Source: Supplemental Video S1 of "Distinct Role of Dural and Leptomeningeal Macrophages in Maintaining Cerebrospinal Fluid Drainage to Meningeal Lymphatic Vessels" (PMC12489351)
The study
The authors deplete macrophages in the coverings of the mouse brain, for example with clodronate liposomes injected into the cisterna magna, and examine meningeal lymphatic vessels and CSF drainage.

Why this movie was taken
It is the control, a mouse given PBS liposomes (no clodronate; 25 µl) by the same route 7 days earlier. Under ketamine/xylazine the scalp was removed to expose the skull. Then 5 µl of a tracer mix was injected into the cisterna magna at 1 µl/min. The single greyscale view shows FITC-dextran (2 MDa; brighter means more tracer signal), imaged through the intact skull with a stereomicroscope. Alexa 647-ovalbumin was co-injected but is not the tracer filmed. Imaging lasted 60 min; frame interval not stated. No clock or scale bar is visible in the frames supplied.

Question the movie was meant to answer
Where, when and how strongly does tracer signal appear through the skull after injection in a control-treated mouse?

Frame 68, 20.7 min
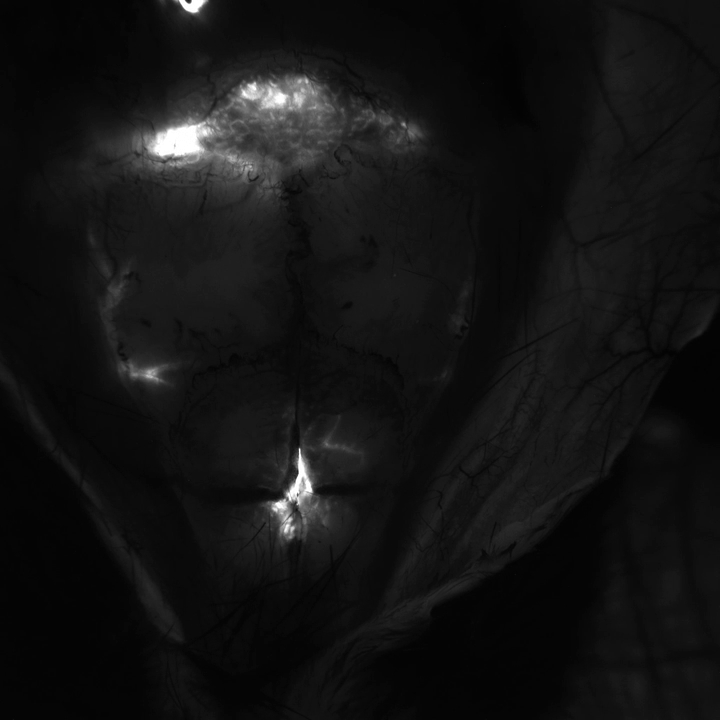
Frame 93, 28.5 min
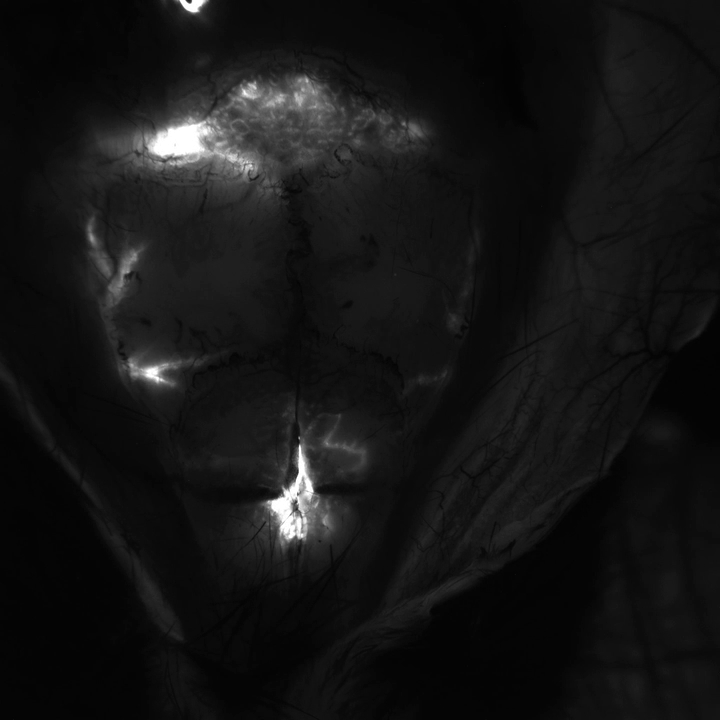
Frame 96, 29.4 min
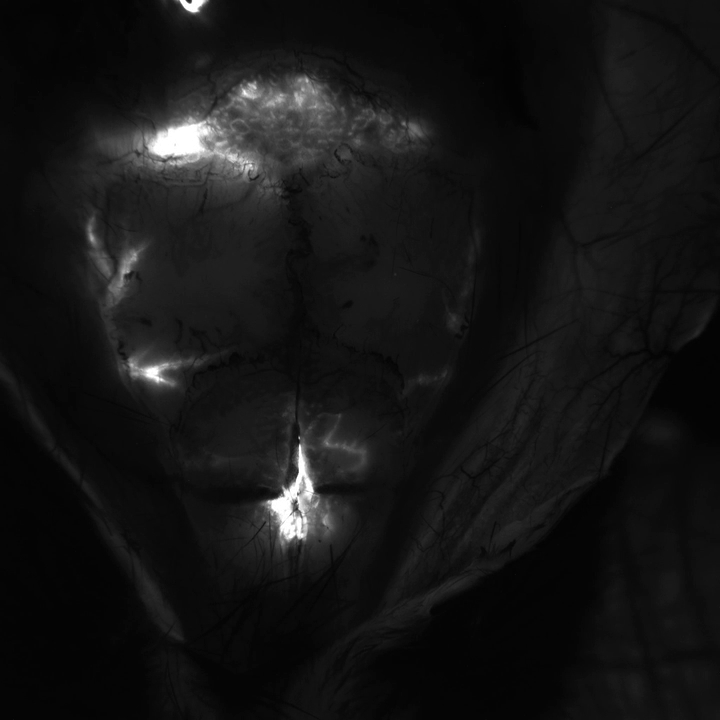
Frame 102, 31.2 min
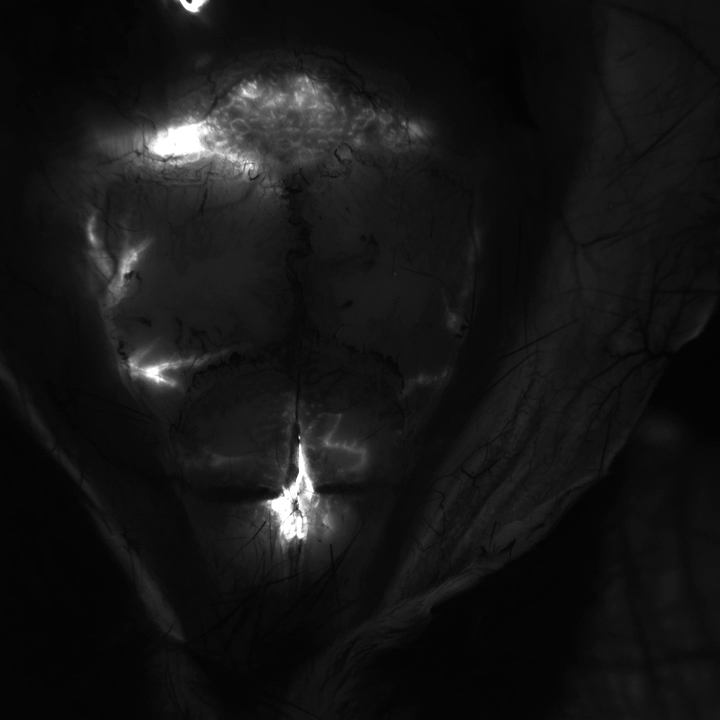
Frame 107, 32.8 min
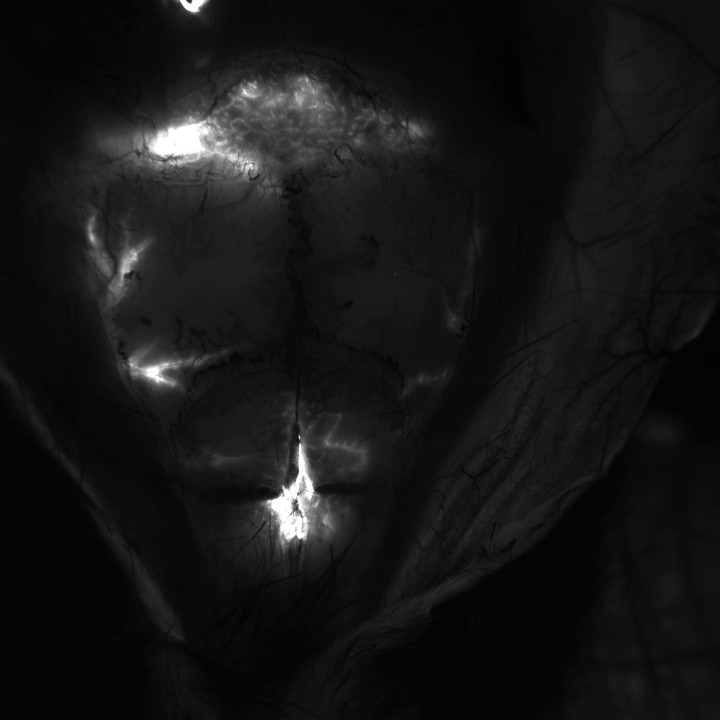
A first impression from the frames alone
A one-sided granular strip grows from the persistent lateral pool toward the presumed sinus confluence. Seen: a faint band joins the lateral focus to the midline by about 13-15 min. From about 20 to 30 min it becomes a bright, granular strip along the rear parietal border, ending in a small curl beside the sagittal suture. It stays distinct to 60 min while the neighbouring midline pool fades, and no equal strip forms on the other side. This corrects my notes, which said no line leaves the rear foci. Established: dural lymphatics run beside the transverse sinus and confluence, but a subarachnoid cleft lies there too. Inference: tracer may be entering parasinus dura, or an arachnoid compartment that empties slowly. The strip could also be the rim of the CSF pool seen through suture bone, so uptake is not shown.

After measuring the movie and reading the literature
Brain-fluid dye gathers along one rear skull edge
In one control mouse, dye injected into the fluid around the brain slowly brightens a one-sided band along the back edge of the skull bone; the paper's own pictures show similar bands, and the film cannot tell whether the dye lies in the cleft below the brain's covering or in the covering itself.

What cannot be decided comes first: this film has no depth, so it cannot say which layer holds the tracer or why one side is favoured. Sections or reporter mice would be needed.

What is seen, in one control mouse, is a strip along the rear edge of the left parietal bone (image side). Its middle rises from 14.5 grey levels to 82 at 13.6 min and about 180 at 40 min, and is still 155 at 60 min, while the midline pool falls from about 248 to 59. The left is brighter in 9 of 9 mirrored column pairs, though the right carries weaker signal. The strip is a separate ridge whose ratio to nearby glow changes, so it is not just spread light. The bone in front of it shares the left bias, so some glow is present.

The described growth toward the midline is not supported. Seven points along the strip reach the same brightness within 15.5-20.1 min in no spatial order, and the medial end brightened early beside the pool. It fills in place and stops short of the midline.

The clodronate film shows a weaker strip on the opposite side, 15 of 15 column pairs. In the paper's transcranial pictures, about nine animals by eye, five show a one-sided strip at some time, two are bilateral or mixed and two show none. The pattern is therefore common but not a rule, and neither side nor treatment is essential.

The authors read the signal as flow toward dura through arachnoid cuffs and label such bands transverse sinus. Their tissue supports both candidates. One isolated brain keeps a one-sided deposit on this border. Isolated dura also carries dextran along the sinus and confluence, largely outside lymphatic vessels; opening Fig S8 lowered my confidence in the cleft. An earlier study traced similar transcranial signal to the transverse fissure with little in dura; another found tracer around the sinus; a third saw no filling of these lymphatics. I lean to the cleft at about 0.5, dura at 0.38, and both may contribute. Lymphatic filling has no support here. Slow emptying is untested, since continued inflow would look the same.

The event is pictured without comment in the source paper: a control mouse in Fig 3F shows a left spot becoming a one-sided strip. What remains is a caution for whole-skull tracer density: it may include retained fluid as well as drainage.

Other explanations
1) Perisinus dural stroma, reached for example at arachnoid cuff exits (the authors' reading), about 0.38. For: text, S5D, 2H, S8B. Against: 1 of 1 brain shown keeps a one-sided deposit; the dura panels are other, fixed animals. Both compartments may contribute.
2) Dural lymphatic filling, about 0.03. Against: no thin vessel or moving front; S8B dextran mostly outside LYVE-1 vessels; PMC5681558 saw none filled with its tracer.
3) Scatter from the saturated focus alone, about 0.03. Against: distinct ridge and trough; strip/halo ratio 0.9 to 3.4 (mid) and 9.7 to 2.2 (far). For some scatter: the bone just rostral shows almost the same left/right bias as the strip (0.54-0.63 against 0.53-0.63), as glow would.
4) Injection leak, backflow or damage from the earlier injection, about 0.06. For: bright lateral focus by 2-5 min, one side. Against: similar strips in several animals; not excluded for this mouse.

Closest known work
Nearest: PMC7706057 (passages opened): transcranial imaging after cisterna magna albumin; signal over the transverse sinus traced ex vivo to the transverse fissure, little in dura. Same route, view and site. Differs: albumin, isoflurane, and no one-sided strip in the passages read.
PMC9253621 (passages opened): ovalbumin in perisinus spaces of the transverse sinus and some lymphatics; fixed light-sheet data.
PMC5681558 (passages opened): no filling of dural lymphatics; ventricular infusion of a PEG tracer.
PMC6338719 (passages opened): transcranial spread along middle cerebral artery branches.
The arachnoid cuff exit paper was not found by search.
Left as new: only measured time course and side, in two mice.

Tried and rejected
Scatter as sole cause: ratios not constant, though the rostral control band did not discriminate because it shares the left bias in S1. Travelling front: absent. Drift and exposure: small or global. Locating the transverse sinus from frame 1: not possible. A universal one-sided pattern: rejected by the 4 of 9 panels without it. One script failed and was rerun.

